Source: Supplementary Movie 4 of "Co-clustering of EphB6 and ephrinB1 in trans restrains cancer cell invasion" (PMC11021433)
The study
The authors co-culture two sublines of the human breast cancer line MDA-MB-231, one expressing EphB6 (an Eph receptor lacking kinase activity) and the other ephrinB1, a membrane-bound ligand, and film live cells where the two kinds meet. Expression is induced with doxycycline.

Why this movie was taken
It belongs to a set comparing wild-type EphB6 with EphB1, a kinase-active Eph receptor, and a kinase-inactive EphB1 mutant. This one shows wild-type EphB6. Cyan is EphB6-mNeonGreen; magenta is ephrinB1-Halo labelled with a far-red dye (JF646 on the title card, JFX650 in the matching figure legend); overlap looks white. After a title card there is one image panel, a lattice light-sheet maximum-intensity projection. The printed clock, apparently h:min:s, ends at 00:29:55. The scale bar has no printed value; it is probably 10 µm, as in the matching figure.

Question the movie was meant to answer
What happens over about 30 min to the receptor and ligand signals where the two cell types touch, and does any signal move into either cell?

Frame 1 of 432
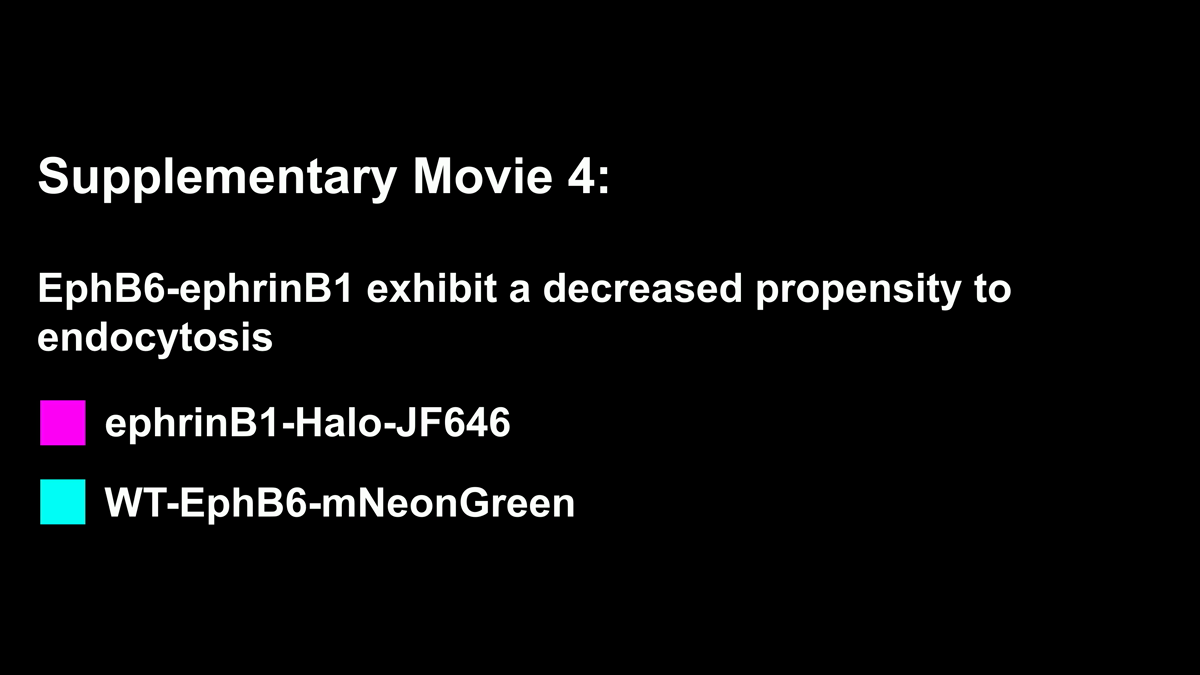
Two sublines of MDA-MB-231 breast cancer cells are grown together and filmed where they meet, one carrying the receptor EphB6 and the other its ligand ephrinB1. Both proteins span the plasma membrane, so they can bind only where the two cells touch, receptor on one surface and ligand on the other. In other Eph-ephrin pairs, binding clusters the two proteins at the contact, and the receptor's kinase phosphorylates itself and starts signalling. To separate, the cells must break or remove these bridges, by cleaving them or by trans-endocytosis, in which one cell engulfs the complex together with a piece of its neighbour's membrane. That removal often accompanies repulsion. EphB6 has no kinase activity, so the experiment asks whether its complexes with ephrinB1 stay at the contact or are taken in, and by which cell. EphB6-mNeonGreen and ephrinB1-Halo report each protein's location; puncta carrying both inside one cell would suggest trans-endocytosis, although in a projection, puncta on the cell surface could look internal.

No cells are visible yet, so their starting state is unknown. The title card states the authors' conclusion, a decreased propensity to endocytosis, presumably relative to EphB1; that is a claim to check against the frames, and this movie alone lacks the comparison.

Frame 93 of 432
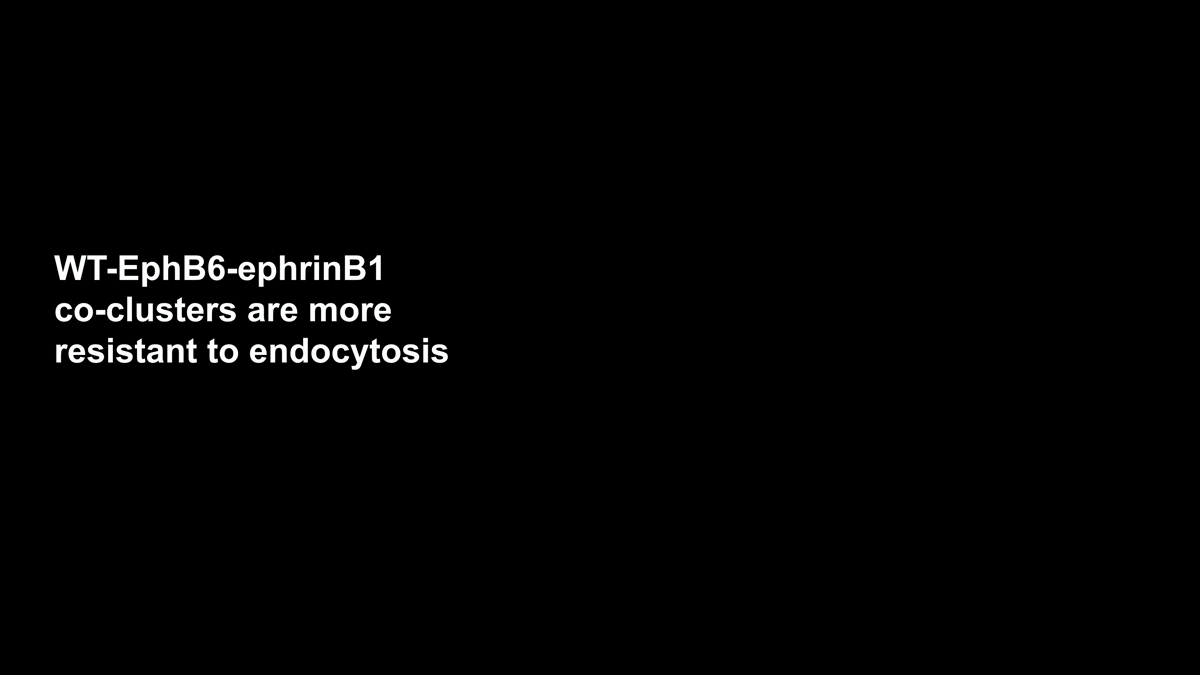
No cells have appeared yet, so neither the receptor nor the ligand has been seen to do anything. A second text card refines the authors' claim: EphB6 and ephrinB1 do form joint clusters, and it is these co-clusters that resist uptake. This separates two steps, binding and clustering across the contact, then engulfment of the clusters.

For other EphB-ephrinB pairs, engulfment depends on Rac-driven actin remodelling and dynamin scission, and can run into either cell [PMC6781437]; for EphB2 it also uses clathrin adaptors [PMC5836524]. Losing kinase activity might weaken such recruitment, but it need not: EphB6 can be phosphorylated by Fyn, EphB1 or EphB4 [PMC8347583], and the authors label the companion movie of kinase-inactive EphB1 as still undergoing endocytosis. Any resistance here may therefore come from other features of EphB6, or from larger clusters.

If the claim holds, double-labelled clusters should persist where the cells touch, with few double-labelled puncta travelling into either cell. Persistence alone would not prove that the same molecules stay, since steady replacement could look alike.

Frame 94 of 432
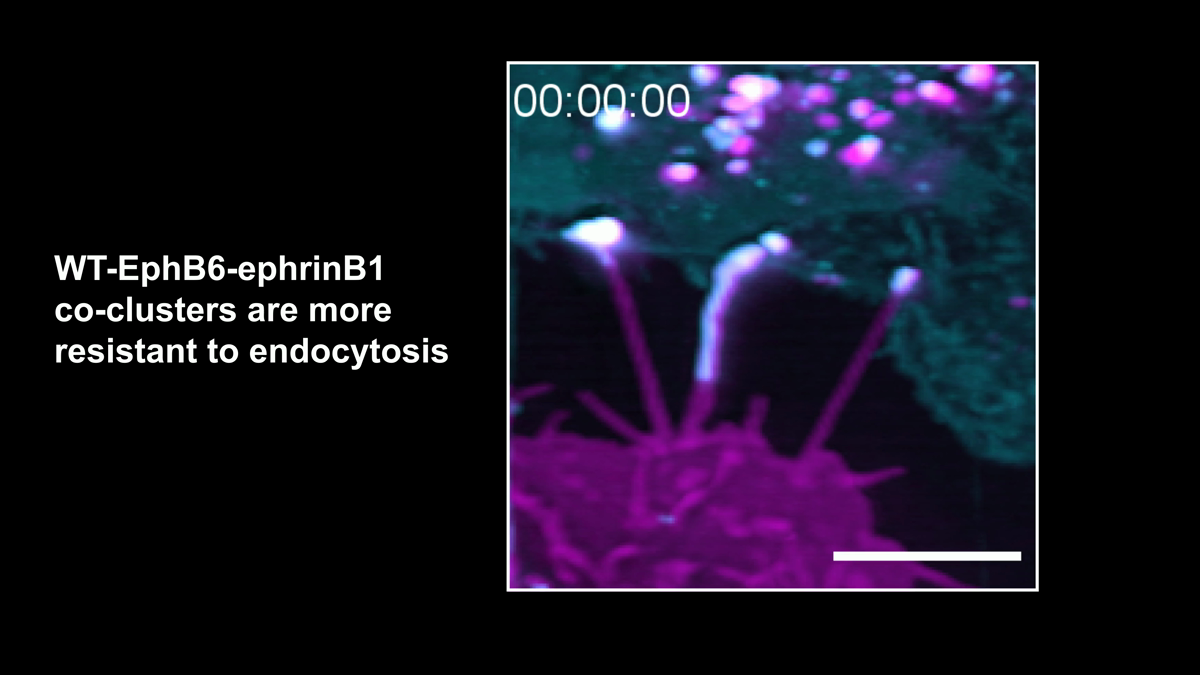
The two cells are already touching when filming starts. The ephrinB1 cell bridges the gap with long, thin protrusions, probably actin-based filopodia, and three reach the EphB6 cell's edge. Where they land, receptor and ligand concentrate together far above their levels on the surrounding membrane, as expected if binding across the contact traps and clusters both.

In the middle bridge, EphB6 runs with ephrinB1 along most of the length and stops sharply near the base. An EphB6-bearing protrusion probably lies along the filopodium or wraps it, making one extended contact.

The EphB6 cell also holds many bright puncta away from its edge, several carrying both proteins and others richer in ephrinB1. Ligand has therefore probably already been transferred, so resistance to uptake cannot mean none occurs. In this projection, some puncta could still sit on the surface, and their origin precedes the recording.

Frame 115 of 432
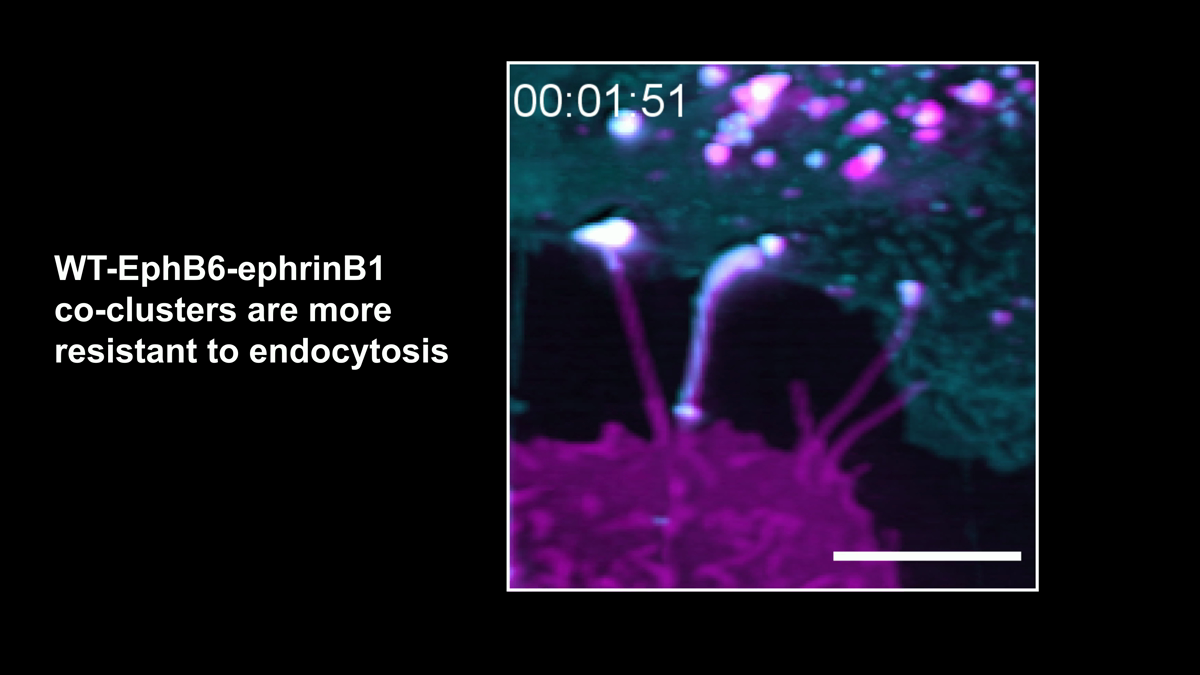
The EphB6 cell is now enlarging its contact with the ephrinB1 cell. Along the middle bridge, the end of the receptor-bearing segment first draws back by about 1 µm over some 25 s, then advances until it almost reaches the ephrinB1 cell body, with a double-labelled knob at its tip. If the bar is 10 µm, it advances at roughly 2 µm per minute, within the range of actin-driven filopodia. Binding ligand on the way probably helps hold it to that track. EphB6 and ephrinB1 look slightly offset along the bridge, but ephrinB1 is displaced to the same side at compact puncta too, so this may be a camera offset and cannot tell a protrusion lying along the filopodium from one wrapping it.

The ephrinB1 cell also extends a new filopodium that overlaps the EphB6 cell's edge, with no strong co-cluster there yet.

The three original end clusters remain in place, and no punctum visibly leaves them. The EphB6 cell's older puncta shift about, consistent with mobile vesicles. Less than two minutes cannot establish resistance to endocytosis.

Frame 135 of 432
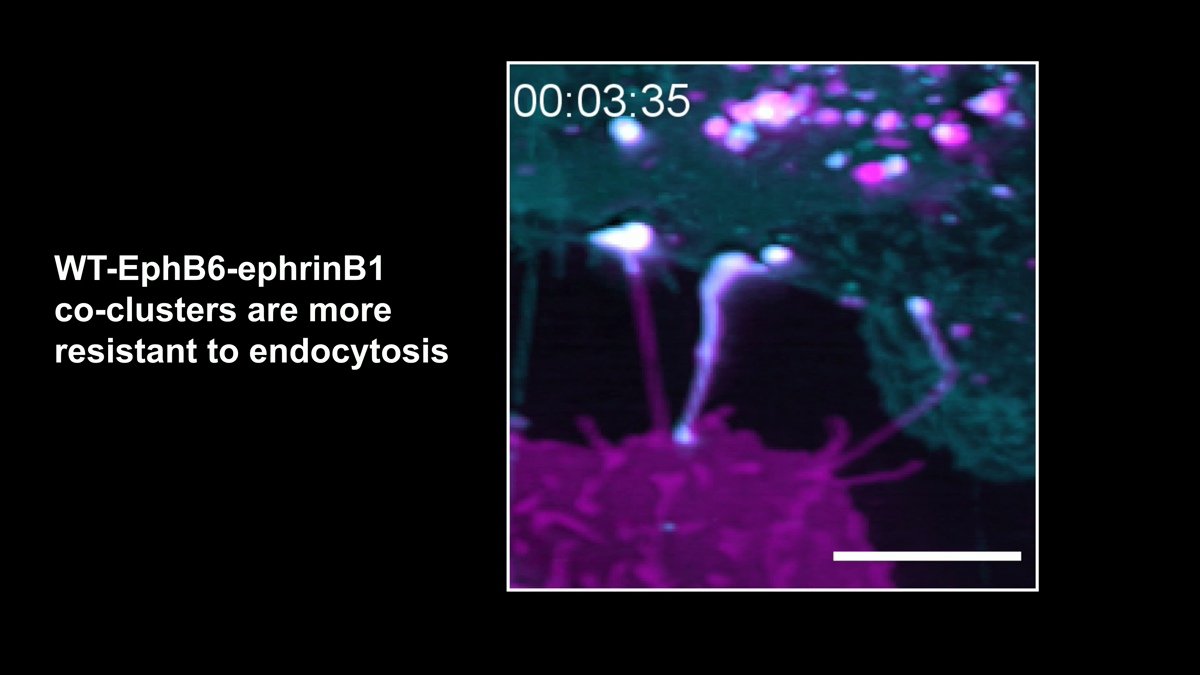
The two cells are now sharing more bound surface along two bridges. In the middle one, the EphB6-bearing protrusion reaches the ephrinB1 cell body and stays there. On the right-hand filopodium, EphB6 spreads from the tip cluster down the distal shaft, which bends along the EphB6 cell's margin. Receptor probably binds ligand progressively as the membranes come together, though a protrusion hidden against that edge could contribute. The newer filopodium loses its overlap with the EphB6 cell without forming a co-cluster, so not every approach produces a lasting contact.

The middle bridge's end cluster draws apart from the shaft, leaving a tapered end and at most a thin link. That could precede scission, but the cluster remains at the margin and has not moved inward. Small ephrinB1-rich puncta appear briefly near the end clusters; the sampling cannot show whether they came from them. A small EphB6-bearing spot persists over the ephrinB1 cell, possibly earlier transfer in the opposite direction. The bright contact clusters themselves are retained.

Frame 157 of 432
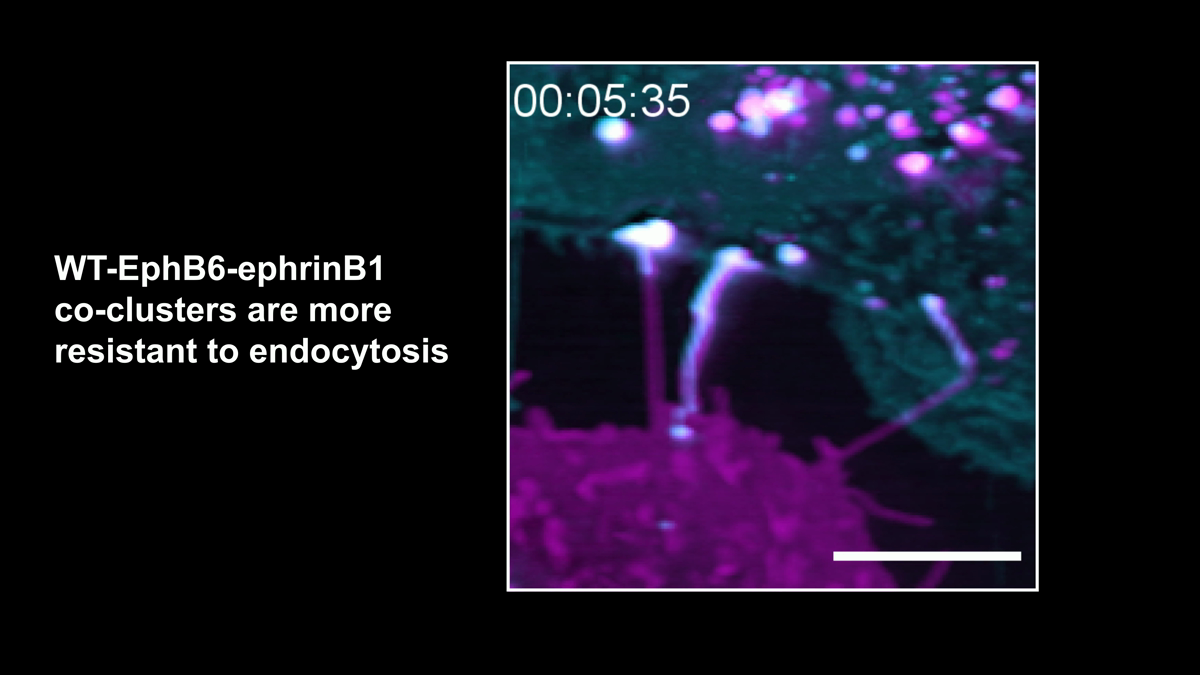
The EphB6 cell keeps its bright co-clusters at the contact for another two minutes, and none is seen travelling inward. The middle bridge's end cluster is now plainly separate from the shaft, whose tapered end shortens by 5:35. That fits scission or loss of a thin tether, yet the detached cluster stays at the margin, so separation from the shaft does not by itself mean uptake. Faint ephrinB1-rich spots beside it come and go, too briefly to trace.

Bound surface still grows modestly: EphB6 now extends a short way down the left filopodium, and past the bend of the right one. At the middle bridge's far end, the receptor-bearing knob begins to look pinched from the shaft, a possible early step toward transfer into the ephrinB1 cell.

The ephrinB1 cell also throws out a filopodium that sweeps down and withdraws in about a minute. The filopodia bound to the EphB6 cell persist meanwhile, suggesting that co-clusters anchor them. Among the older puncta, a ligand-rich and a double-labelled one come to overlap, by fusion or simply by projection.

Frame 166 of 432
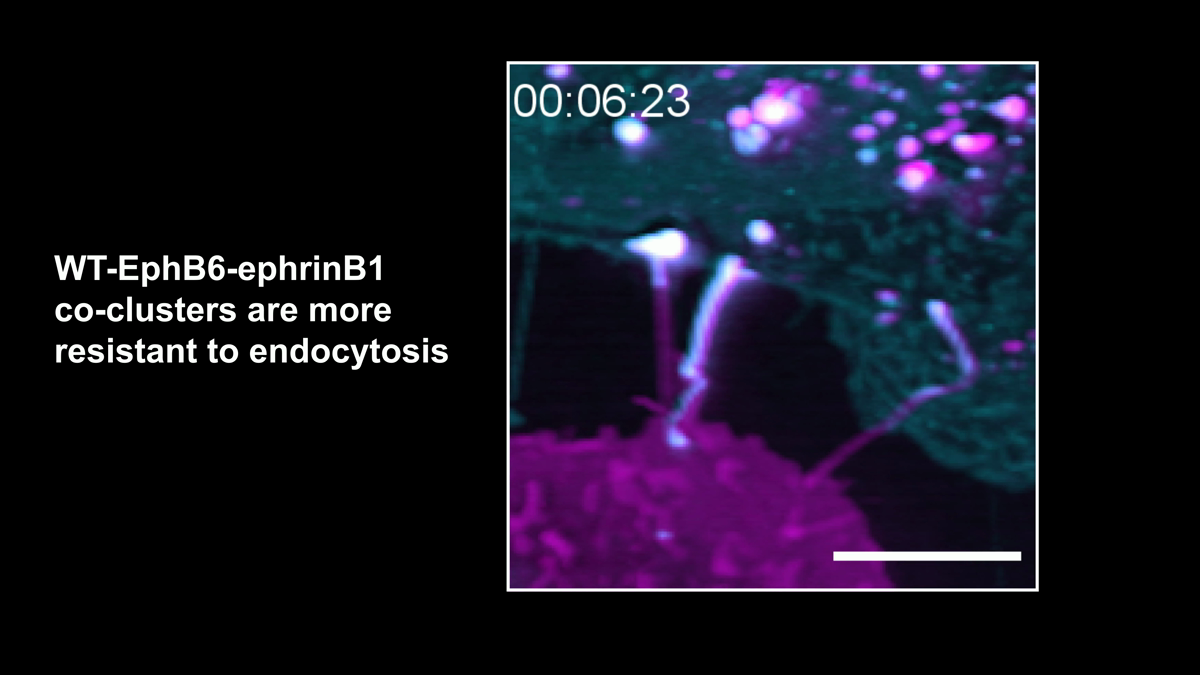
The EphB6 cell now probably takes up one piece of the contact. The co-cluster that had separated from the middle bridge leaves the margin: from 5:35 it passes behind the bridge's end, then moves inward to about 2 µm from that end by 6:15, before slipping back slightly. It carries both proteins throughout, so ligand and receptor travel together. Scission followed by trans-endocytosis would explain this, with actin or motors carrying the vesicle, but in a projection the cluster could instead be sliding over the cell surface. This is the first co-cluster seen leaving, so resistance is not absolute, although the much larger clusters at the left and middle bridges stay put.

Along the middle bridge, a small knob travels toward the ephrinB1 cell at roughly 3 µm per minute and becomes a sharp kink near its base. That suggests buckling, or sliding of one protrusion along the other. The distal knob looks rejoined to the shaft, which weakens my earlier suggestion that it was pinching off.

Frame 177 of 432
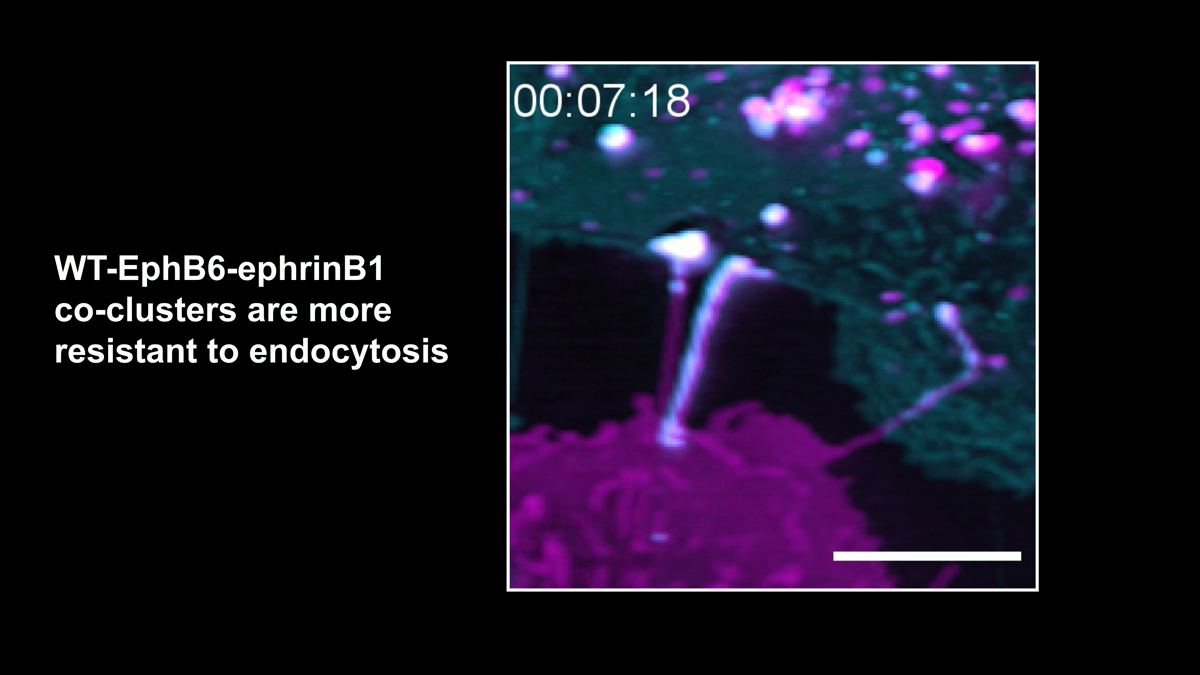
The co-cluster that left the margin now goes deeper over the EphB6 cell, which strengthens the case for trans-endocytosis. It hovers about 2-2.5 µm from the middle bridge's end until 7:10, then jumps to roughly 3 µm by 7:18, still carrying both proteins. Such stop-and-go movement suits a vesicle intermittently pulled by motors, though a projection cannot exclude surface sliding.

The middle bridge straightens as its kink reaches the ephrinB1 cell and merges with the distal knob. Slack has probably been taken up, either by pulling or by the two protrusions sliding along each other. Its other end lies further along the EphB6 cell's margin, so contact is retained there.

On the left filopodium, a small double-labelled bead separates from the end cluster but remains on the shaft. The right filopodium now carries EphB6 closer to its base while the ephrinB1 cell's edge advances beside it. A thin EphB6 protrusion briefly probes the gap and withdraws without binding a partner.

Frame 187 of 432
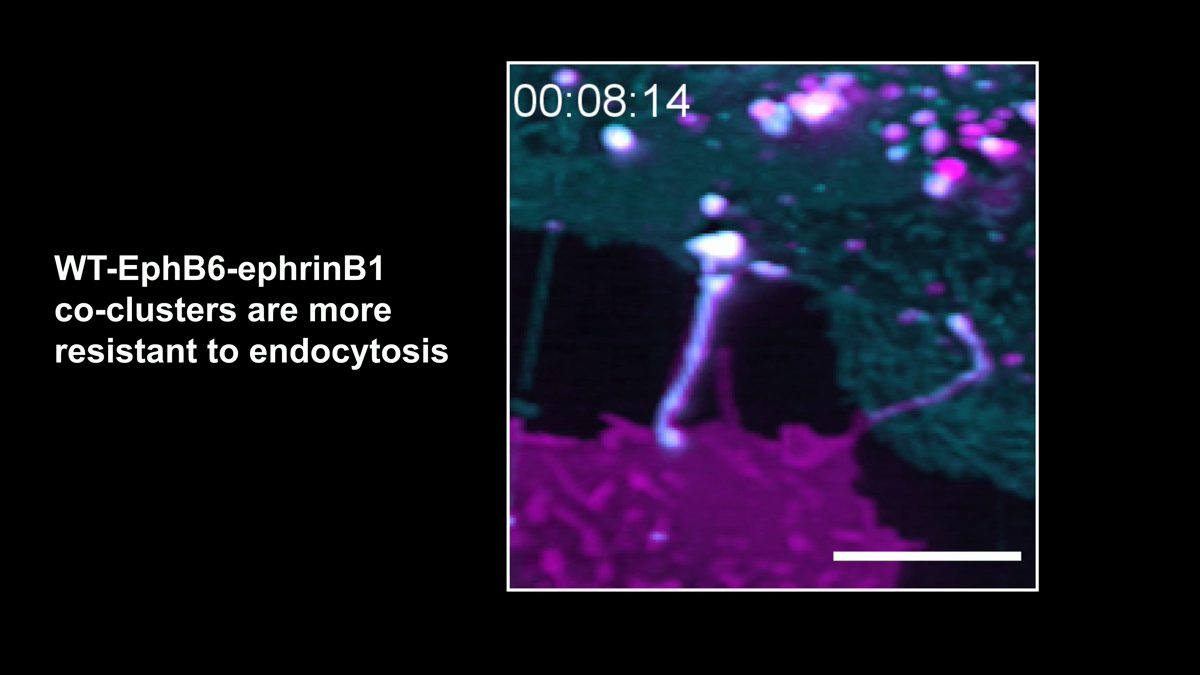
The EphB6 cell keeps its largest co-cluster at the margin, but the cluster slides along the edge. The left end cluster shifts about 2 µm toward the middle bridge, and its filopodium becomes indistinguishable from the bridge by 7:58. The two bound filopodia may be bundling, or only overlapping in projection. The cluster stays compact and strongly double-labelled, so it is mobile along the contact without visible uptake.

As they converge, the bridge's margin-hugging end thins. EphB6 shows a gap there by 7:58, leaving a brighter double-labelled fragment at the margin, but ephrinB1 still joins the two faintly. The strand is therefore being drawn thin, and the fragment has neither come free nor moved inward.

The earlier co-cluster dips toward the margin at 7:34, then runs sideways behind the left cluster, covering roughly 2 µm between 7:58 and 8:14. That fast run suits motor transport, but it is not going steadily deeper, so the case for internalization is no stronger. The ephrinB1 cell probably extends a new filopodium beside the bridge, not yet binding EphB6.

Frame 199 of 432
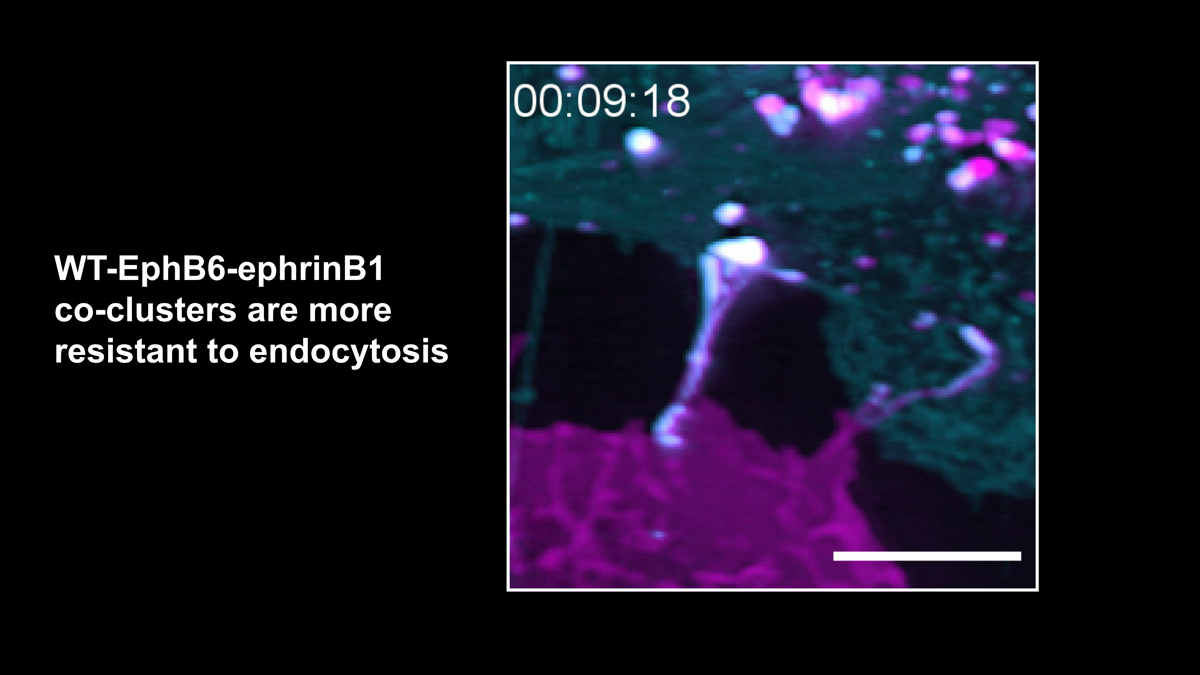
The EphB6 cell still keeps its largest co-cluster at the margin while starting a new one nearby. Beside the right filopodium's base, the ephrinB1 cell raises a short protrusion at 8:22 that carries mainly ligand. By 8:46 its tip, against the EphB6 cell's edge, also carries EphB6, and a small double-labelled knob remains at 9:18. Binding across a fresh contact can therefore gather receptor within tens of seconds, although overlap with EphB6 membrane could contribute. The unbound filopodium beside the bridge bends and is lost by 9:18 as the edge bulges there.

The bridge now forks below the main cluster, which supports a bundle of several strands. The brighter branch slides past the cluster to its far side, a fainter double-labelled one still runs to the marginal fragment, and a short beaded stub hangs from the cluster itself.

The EphB6 cell's contents shift sideways by about 1 µm, carrying the cluster along and tilting the bridge. The smaller co-cluster stays about 2 µm behind it, so uptake has not visibly progressed.

